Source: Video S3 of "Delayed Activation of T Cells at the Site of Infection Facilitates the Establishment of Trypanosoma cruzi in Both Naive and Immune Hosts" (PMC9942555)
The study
The authors infect mice through the skin of the ear or footpad with fluorescent or luciferase-expressing T. cruzi, the parasite that causes Chagas disease. They follow the parasites, the host cells that contain them and the local immune response at the site of entry.

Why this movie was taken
It is one of a set of live recordings of infected ears made at different times after infection (20 min, 24 h, 4 days and 5 days). This one is from 4 days. An anaesthetised hairless mouse (SKH-1 backcrossed to C57BL/6) was imaged non-invasively with an Olympus OV100 system. The ear had been injected under the skin with trypomastigotes, the motile form of the parasite, expressing tdTomato (the methods give 2.5 × 10^5 in 2 µL per ear). Red is tdTomato, marking the parasites; host cells carry no label. Single panel, 68 frames, with no printed clock or scale bar; frame interval and scale are not stated.

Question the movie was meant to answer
At 4 days after infection, where is the parasite signal in the ear, and is any of it moving?

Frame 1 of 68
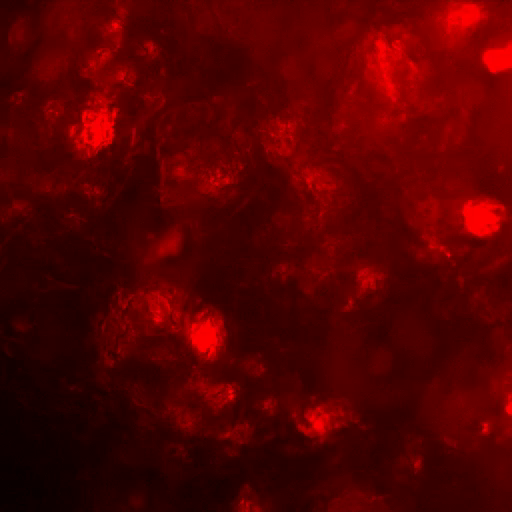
Four days after trypomastigotes were injected under the ear skin, the parasite is probably in its hidden, multiplying phase. From other work, a trypomastigote enters a nucleated host cell such as a fibroblast or macrophage, escapes its vacuole into the cytosol, and becomes a round amastigote with only a short flagellum. Amastigotes begin dividing after about a day, and over roughly four to five days they fill the cell, regain long flagella as trypomastigotes and burst out to infect neighbours or reach the blood and lymph.

The tdTomato signal fits this stage: it is concentrated in a few compact, intense patches scattered through the skin, as expected if many parasites are packed into individual host cells. Because host cells are unlabelled, their outlines and identity can only be inferred. The fainter, mottled patches and fine fibres are less certain; they could be deeper parasite clusters, but skin structures such as hair follicles, sebaceous glands and collagen also autofluoresce.

No isolated slender parasite can be identified with confidence between the patches. One frame cannot show motility, so the test ahead is whether any signal travels through the tissue or stirs within a patch, which would point to motile trypomastigotes, while the rest stays put.

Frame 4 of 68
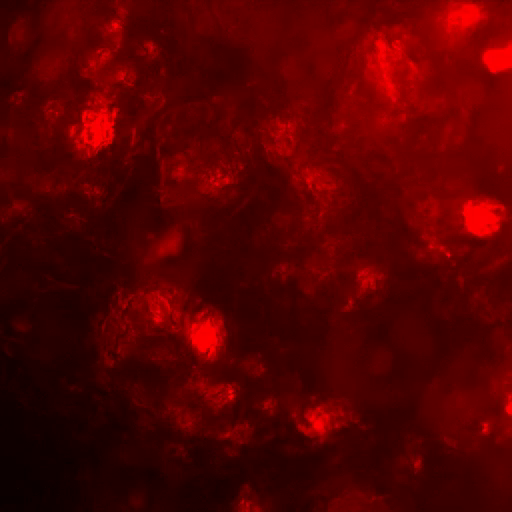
Most parasites held in the skin stay put over these frames, but a few spots stir in place. In one mottled patch, lying in the darker tissue between the brightest clusters, a bright bead at the end of a short strand fades by frame 4 while the strand becomes continuous. In the broad mottled area beside it, a small compact body changes its outline. No signal crosses the tissue between patches.

The still patches fit amastigotes confined inside host cells, since their flagellum barely emerges from its pocket and cannot drive swimming. The stirring spots fit something livelier: a trypomastigote beats a long flagellum, so even one trapped in a host cell or snagged in collagen should bend and change shape without travelling. That identity is a guess from behaviour.

Stillness elsewhere is not proof of amastigotes, because autofluorescent skin would be just as static and the brightest patches are saturated, which could hide stirring inside them.

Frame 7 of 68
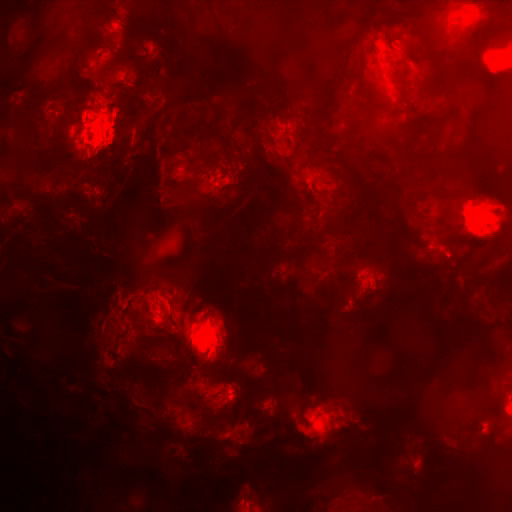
The parasites in the skin are at their quietest so far: the bright strand in the mottled patch barely changes over these frames. The small compact body nearby still reshapes its outline slightly, and faint variation continues in a ring-like patch beside the brightest round patch. Nothing crosses the darker tissue between patches, and most mottled areas keep the same internal grain.

A pause and resumption would suit living parasites, whose beating is intermittent, but this is only a short lull. The still majority continues to favour a resident, probably intracellular population, although stillness does not establish that every mottled area is parasites. A lack of growth says little here. In cultured cells amastigotes take many hours to divide, so a patch would not be expected to enlarge during a short live recording even if its parasites were multiplying.

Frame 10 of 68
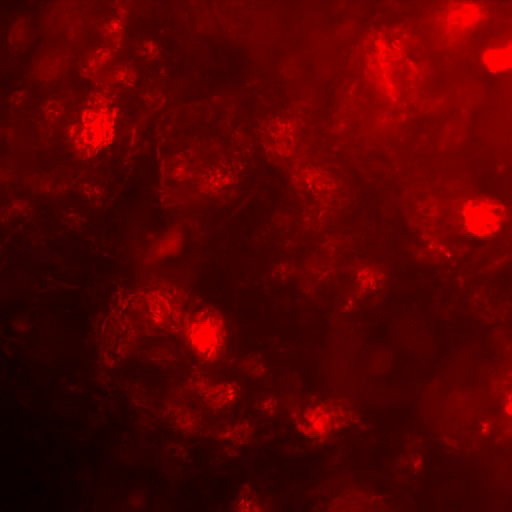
A parasite-sized structure is again flexing in the mottled patch between the bright clusters: by frame 10 its strand has curved and formed a small hook at one end. The neighbouring compact body and a faint spot below the broad hazy patch also vary, while the intense grainy patches stay put. The diffuse glow changes only within flicker, so it is not evidence of parasites spreading or being released.

The movement bends a structure without shifting it, which argues against a second way parasites could move: being carried inside a host cell. In other tissues, crawling leukocytes typically cover several micrometres a minute, so an infected one could drift as a compact bright body even though its amastigotes cannot swim. No patch drifts here, which is compatible with parasites in resident cells such as fibroblasts or settled macrophages. Without a known frame interval, though, slow carriage cannot be excluded.

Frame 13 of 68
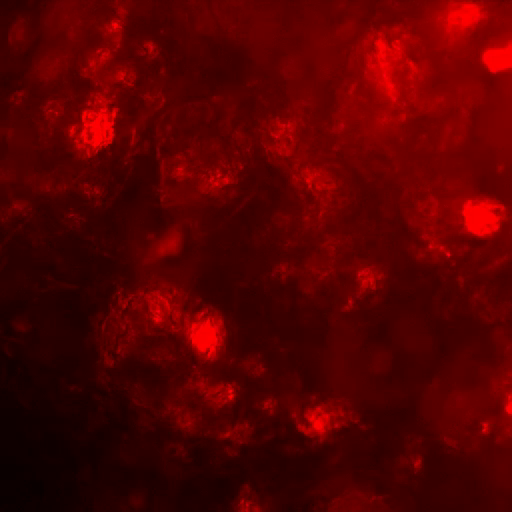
The strand in the mottled patch keeps flexing: its bend is deeper and brighter by frame 13. The faint spot below the hazy patch and one shoulder of the brightest round patch's rim also vary, while the grainy intense patches keep their pattern.

The short beaded streak beside that round patch is a useful comparison, because its small, unsaturated points would reveal the bending of a single trypomastigote better than a crowded patch could. It keeps its shape and place, so it is more likely a few non-motile parasites or an autofluorescent skin structure. The skin therefore probably holds both stirring and still material side by side.

No signal appears and vanishes along a track, so there is no sign of parasites carried in blood or lymph. That is weak evidence, since a parasite in flowing blood could cross the field between frames or blur into the background.

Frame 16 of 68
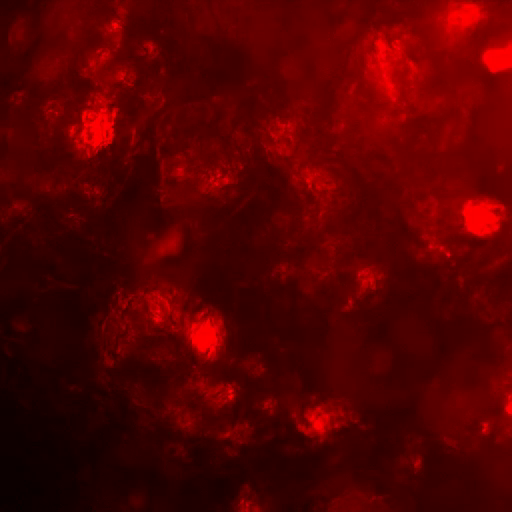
The parasites split again into still and stirring groups: the strand in the mottled patch bends into a tighter curve by frame 16 and the compact body beside it changes outline, while the grainy intense patches and the beaded streak keep their shape. No parasite is seen swimming away, being carried or leaving a host cell.

Repeated bending is the only sign of activity here, and it is the best hint that some parasites in this skin are alive, although movement of the surrounding host cell could contribute. The still patches offer no such sign. Parasites killed and engulfed by macrophages could also remain as motionless bright bodies, because red fluorescent proteins of this family resist lysosomal digestion better than GFP does (shown for a relative of tdTomato, PMC9385206). Replication is a plausible source of the most intense patches, but this is an inference from brightness and the four-day timing.

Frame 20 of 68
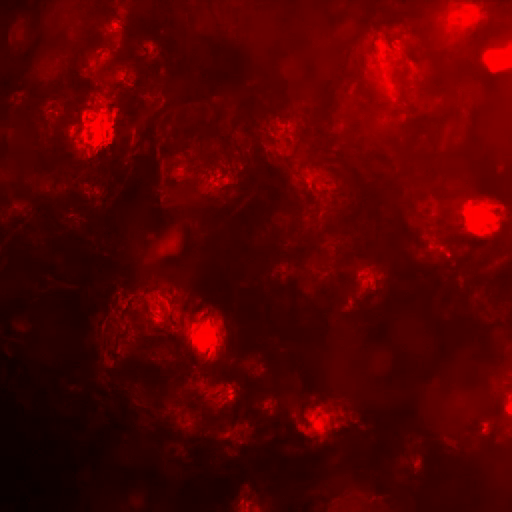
The stirring spots remain active over these four frames: the hook and side arm of the strand in the mottled patch change shape, and the compact body nearby alters its outline. The intense grainy patches and the beaded streak keep their internal pattern. No parasite is seen leaving a patch or being carried by a host cell.

One earlier reading should be loosened. I described the patches as parasites packed into individual host cells, but with no scale bar and unlabelled hosts, a patch could equally be several neighbouring infected cells, blurred together by scattering in the skin. Their uneven spacing would suit either case, since only some of the injected trypomastigotes probably established infection, and each founder's descendants stay together until the host cell ruptures. At four days some cells could be close to that point, because in mice parasites within one cell divide and differentiate out of step (PMC7112235). Local stirring would suit such a cell, but no dispersal is seen.

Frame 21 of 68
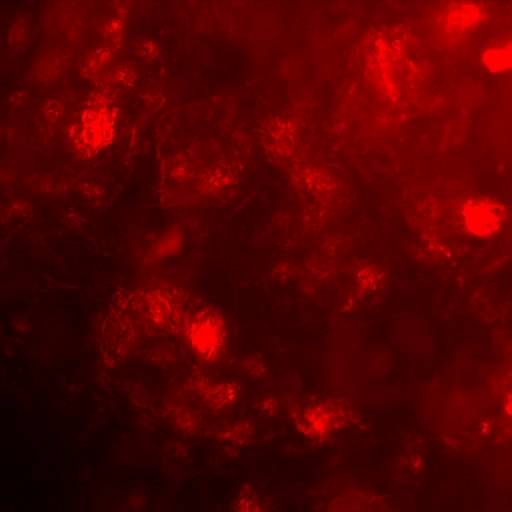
The strand in the mottled patch changes visibly within this single frame step: the separate bead at its end merges back into a curved strand. A bright point on the side of the ring-like patch, beside the brightest round patch, dims at the same time. The grainy intense patches and the beaded streak hold their place and shape.

These changes are not tissue motion, because breathing and pulse in the anaesthetised mouse are not noticeably displacing the ear here and equally detailed patches stay still. Movement that differs so much between neighbouring spots points to a local source, most simply parasites bending or stirring in place. So large a change between successive frames also suggests a process that is quick relative to the frame interval, although that interval is unknown. Dim single trypomastigotes elsewhere could still be lost in the diffuse glow, which probably mixes scattered tdTomato light with skin autofluorescence.

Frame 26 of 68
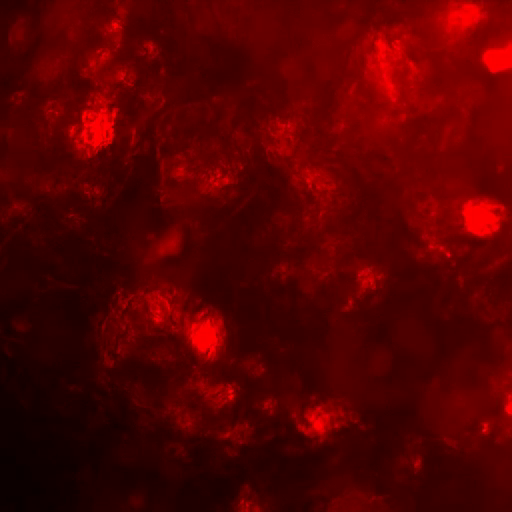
The parasites in several spots keep stirring without travelling. Over these five frames the strand in the mottled patch extends a side arm, the bright point on the ring-like patch sharpens, the faint spot below the hazy patch peaks and then eases, and one shoulder of the brightest round patch changes outline. The grainy intense patches keep their internal pattern, and no parasite is seen swimming off or being carried.

This activity says something about timing. Injected trypomastigotes that never entered a cell have probably dispersed or been cleared by four days, so motile parasites now would more likely be progeny, either newly formed inside host cells or recently released. In culture, cells close to rupture contain highly motile trypomastigotes while their membrane is still intact (PMC8262949). Stirring that stays inside a patch would suit that state, but no membrane is labelled here to show whether these parasites are enclosed.

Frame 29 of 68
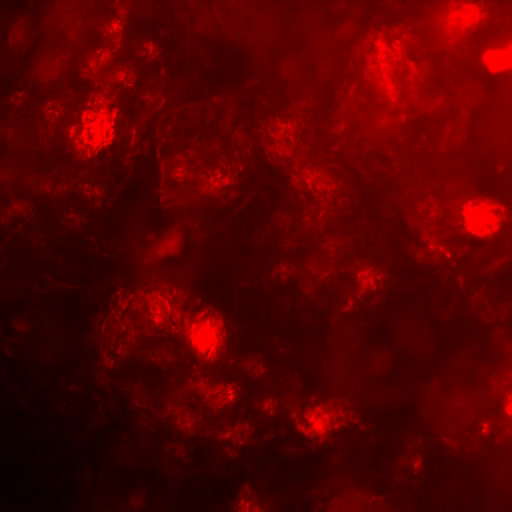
The parasites continue to stir in the same few places: the brightest part of the compact body shifts toward its lower edge by frame 29, and the strand in the mottled patch and the faint spot below the hazy patch also change. The intense grainy patches and the beaded streak keep their outline, and no release or carriage by a host cell is seen.

Amastigotes are one candidate for the source. In cultured cells they beat their short flagellum at about 0.7 times a second without moving the cell body (PMC10128032). Such twitching would probably be too small to resolve through scattering skin, and it would not readily bend a strand several times longer than it is wide. Trypomastigotes wriggling in place are therefore the likelier cause, while the still patches fit amastigotes whose twitching goes unseen. Stillness cannot tell living amastigotes from dead ones.

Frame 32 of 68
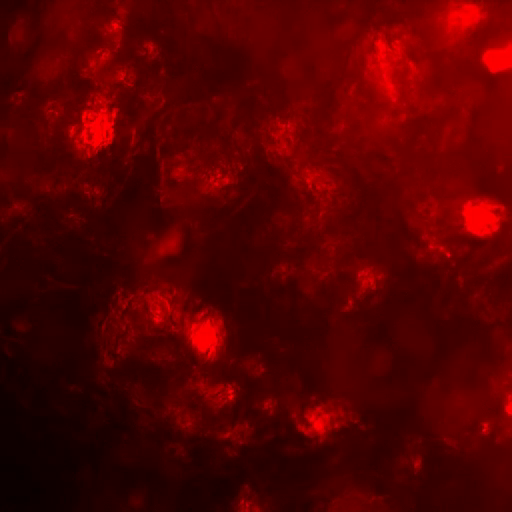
The strand and the compact body in the mottled areas stir strongly over these frames: the strand sends out an arm at frame 30 and regains a bright bend by frame 32, while the body spreads and loses its sharp core. The rim of the intense round patch near the beaded streak is informative too. Its centre is saturated, but the notched shoulder on one side shifts slightly while the opposite edge holds still. Trypomastigotes churning in a host cell would probably make a rim shimmer, so this patch may hold a few motile parasites at one side and still ones elsewhere.

No patch is seen breaking up or fading, so there is no visible sign of infected cells being destroyed. In other mouse infections, parasite-specific CD8 T-cell killing was absent at day 5 and appeared later (PMC1849967). Innate cells could still be acting here unseen, because host cells are unlabelled.

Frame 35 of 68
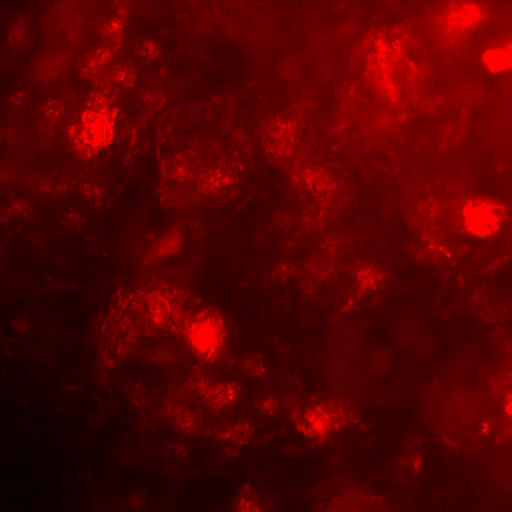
Stirring is now clear at three sites: the hook on the strand in the mottled patch fades, the compact body changes outline markedly, and the shoulder beside the notch of the brightest round patch rises by frame 35. The beaded streak and the elongated ridge within the broad, hazy patch neither bend nor slide. The area between the brightest patches, where a released trypomastigote would have to pass to reach a new host cell, shows nothing travelling through it.

The ridge is therefore unlikely to be a vigorously beating parasite. It could be an elongated infected cell, such as a fibroblast, or autofluorescent skin, and stillness cannot separate the two. The restless spots keep their places while their shapes change, as expected if motile parasites are hemmed in by a host cell membrane or by dense collagen. Which of these holds them cannot be seen.

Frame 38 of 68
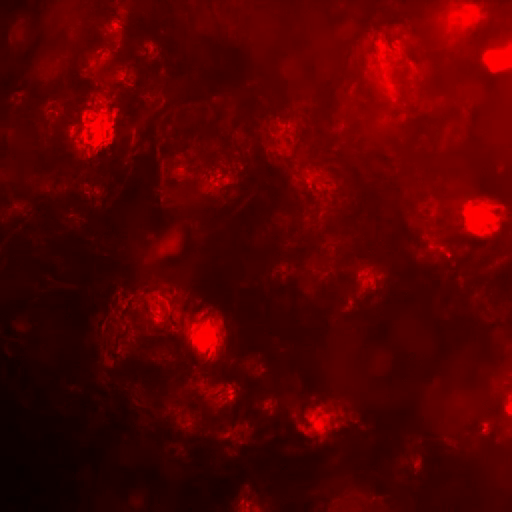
The parasite signal keeps changing shape at a few sites: the shoulder on the brightest round patch sinks back by frame 38, the compact body reshapes again, and the strand loses its hook and then regains a bead at its end. The grainy patches, the beaded streak and the elongated ridge keep their shape and place. The diffuse glow shows no moving front or track that would indicate parasites released into the tissue.

The reversals favour bending or beating over growth or escape, because the shapes come and go around the same point. The evidence for stillness is not equally strong everywhere. The beaded streak and the crisp grainy patches probably lie near the focal plane, so their lack of movement is convincing. The smooth, hazy patches are probably deeper or out of focus, and small movements there could be blurred away.

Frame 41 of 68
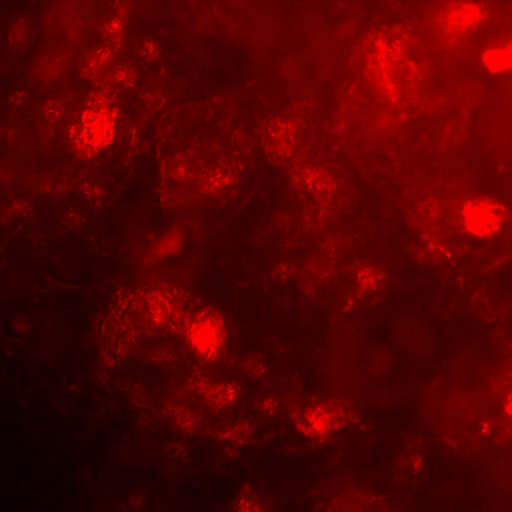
The strand in the mottled patch brightens at its end and raises a short side arm by frame 41, while the faint spot below the hazy patch dims and loses its sharp outline. The grainy intense patches and the beaded streak keep their shape. The movement remains confined: no parasite is seen swimming off, leaving a patch or being carried by a host cell.

A mixture of still and stirring patches is what would be expected if *T. cruzi* spreads through skin in steps. Amastigotes stay confined while they multiply, then turn into motile trypomastigotes, and local spread comes mainly when a host cell ruptures and they swim off. Cells at different stages of that cycle could lie side by side. A short recording may show restless patches without catching a rupture, so the absence of release says little about how far the infection will spread. The sequence itself is inferred from the known life cycle.

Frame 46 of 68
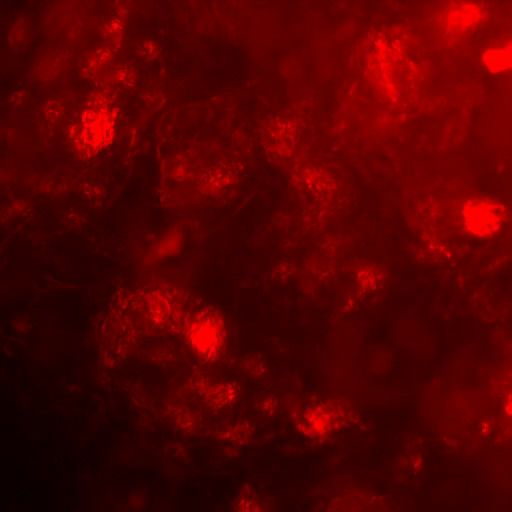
The rim of the brightest round patch makes its largest change so far: around frame 43 a bright arm reaches across the notch, and the notch then opens again. The compact body and the strand in the mottled areas also keep changing. The beaded streak and the elongated ridge hold their shape. No swimming away, release or carriage by a host cell is seen.

The transient arm at the rim fits a parasite, or part of one, swinging across the edge of a densely infected cell or cluster. The saturated core could hide more of the same, so the true number of stirring parasites may be higher than it looks. Some of the fainter, unmoving mottled patches could still be debris from the original inoculum, because red fluorescent proteins resist lysosomal breakdown, so brightness alone does not mark a living infection.

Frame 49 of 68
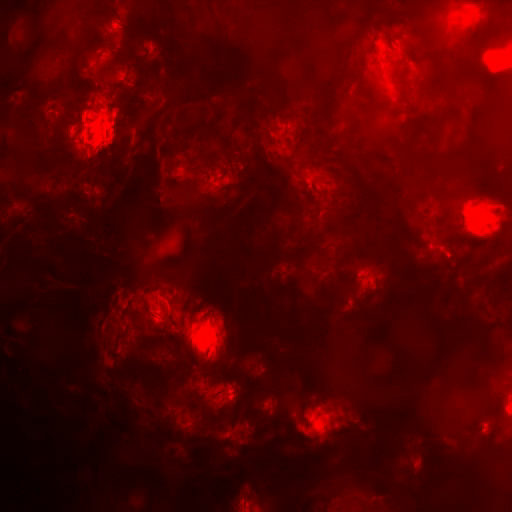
The parasites change less over these three frames, but the stirring sites are still distinguishable: the bead on the strand in the mottled patch persists with small shifts and the compact body regains a broader outline. The intense grainy patches, the beaded streak and the elongated ridge keep their shape. No parasite is seen leaving a patch or being carried by a host cell.

The steady differences in brightness between patches could have a biological source. Host cells may have been entered by different numbers of trypomastigotes or at different times, and in other work some amastigotes slow or stop dividing while their neighbours continue. Activity does not simply follow brightness, since stirring is clearest in mid-bright mottled patches and several of the brightest ones are still. Saturation in the brightest patches and differences in depth could contribute, so neither brightness nor movement can rank how far each infection has advanced.

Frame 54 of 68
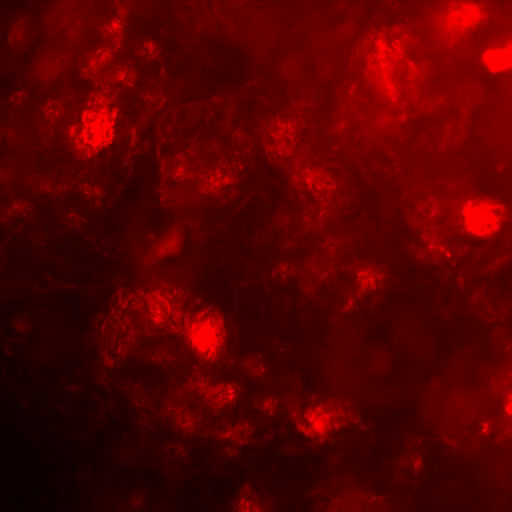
The stirring sites are active again over these five frames: the strand's bead flares at frame 53, the compact body briefly separates into upper and lower parts, and the bright point on the ring-like patch strengthens. The grainy intense patches and the elongated ridge keep their shape, and no track suggests a parasite leaving or being carried.

Cooling needs considering, because an anaesthetised mouse loses heat and its ears are cooler than its core, which would probably slow both flagellar beating and leukocyte crawling. It has not immobilised everything here, so it is unlikely to be the whole reason that other patches in the same tissue are still. A difference in life stage, with amastigotes in the still patches and trypomastigotes in the restless ones, remains a better explanation. Slow carriage by infected leukocytes is less firmly excluded, because cooling would make their movement harder to detect in a short recording.

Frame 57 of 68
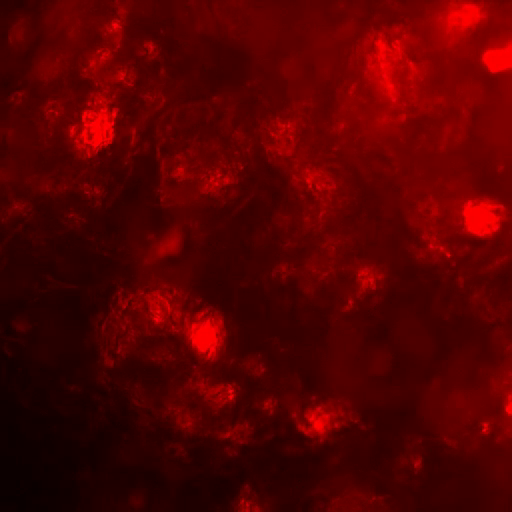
The ring-like patch beside the brightest round patch is active: the bright point on its side widens into a bar by frame 57, although its dark centre keeps its place. The strand and the compact body in the mottled areas continue to change, and the small patch with a short tail varies slightly inside. The beaded streak and the grainy intense patches keep their shape, and no release or carriage is seen.

A stable dark centre with a restless edge would suit an infected cell, since parasites multiply in the cytosol and normally stay out of the nucleus, leaving it as a hollow. A hair follicle or gland seen end-on could also look like a ring, but autofluorescent skin alone would not change along one side while its neighbours hold still. Parasites stirring in or beside the ring are therefore the likelier source, although blood moving through a nearby capillary cannot be ruled out.

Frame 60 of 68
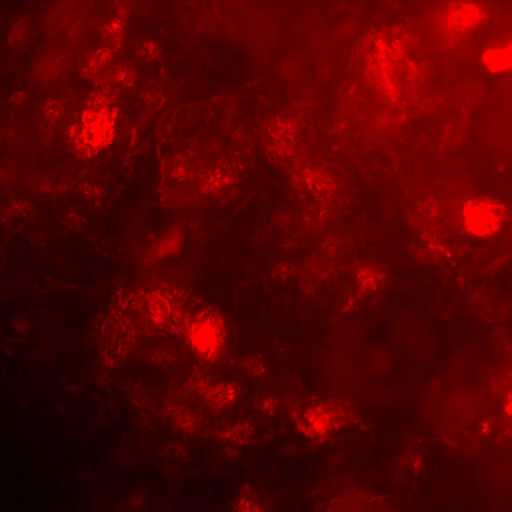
Parasite stirring continues in place: the bead on the strand in the mottled patch is bright at frames 58 and 59 and softer at frame 60, and the bar on the side of the ring-like patch brightens. The grainy intense patches keep their pattern. No swimming away, release or carriage by a host cell is seen.

I have been treating all the most intense patches as probable parasite nests, and that should be narrowed. A cell filling with amastigotes would usually swell into a rounded or spindle-like body, often with a grainy edge, as several patches here do. The blunt, straight-sided body at the edge of the field looks different and evenly bright. It could be a heavily infected cell whose grain is hidden by saturation, but it could also be a fluorescent fragment of hair or keratin on the skin. Its stillness cannot separate these.

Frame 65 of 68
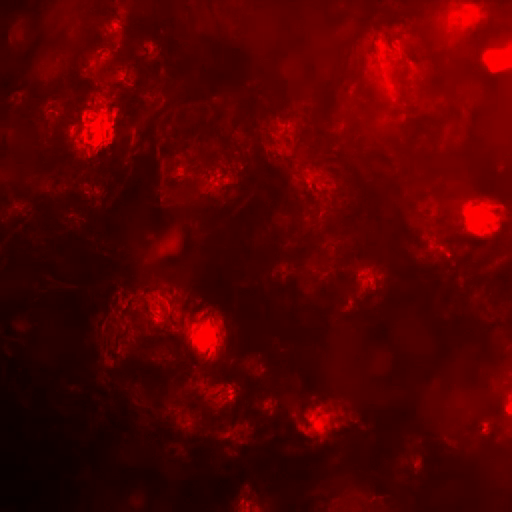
Parasite stirring remains local over these five frames: the bar on the ring-like patch spreads sideways at frame 63 and narrows again by frame 65, and the strand, the compact body and the shoulder of the brightest round patch also vary. The grainy intense patches keep their pattern, and no signal is seen crossing the tissue, leaving a patch or being carried by a host cell.

Since nothing travels between patches now, their scatter was probably set earlier. The injected fluid would have spread trypomastigotes through the loose tissue under the skin, and they could have swum further before entering cells. Some patches could instead be second-round infections started by parasites released before this recording, and motile parasites in a few patches would make such early release plausible. A single late time point cannot separate these histories; following the same patches from the first day would be needed.

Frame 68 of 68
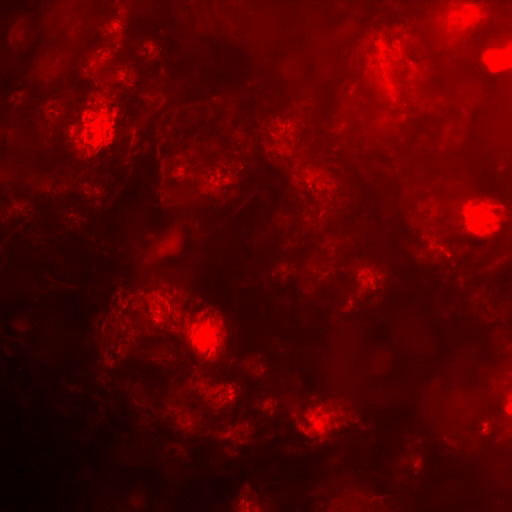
Parasite stirring continues to the end of the recording: the strand in the mottled patch still changes at its bead end, and a bright point on the ring-like patch appears at frame 67 and fades by frame 68. The elongated ridge and the grainy intense patches finish unchanged. For this field at four days, the signal sits in scattered patches. Most of it is still, a small part moves in place, and none is seen travelling or being carried.

The simplest explanation is that many parasites are amastigotes held in skin cells, while a few patches contain motile trypomastigotes, either inside host cells close to rupture or trapped in the tissue beside them. That would place the start of the next round of spread in the skin itself. What the movie shows directly is position and local movement. Life stage, intracellular location and host cell type are inferred. Labelled host cells and faster imaging of the restless patches would test the idea.

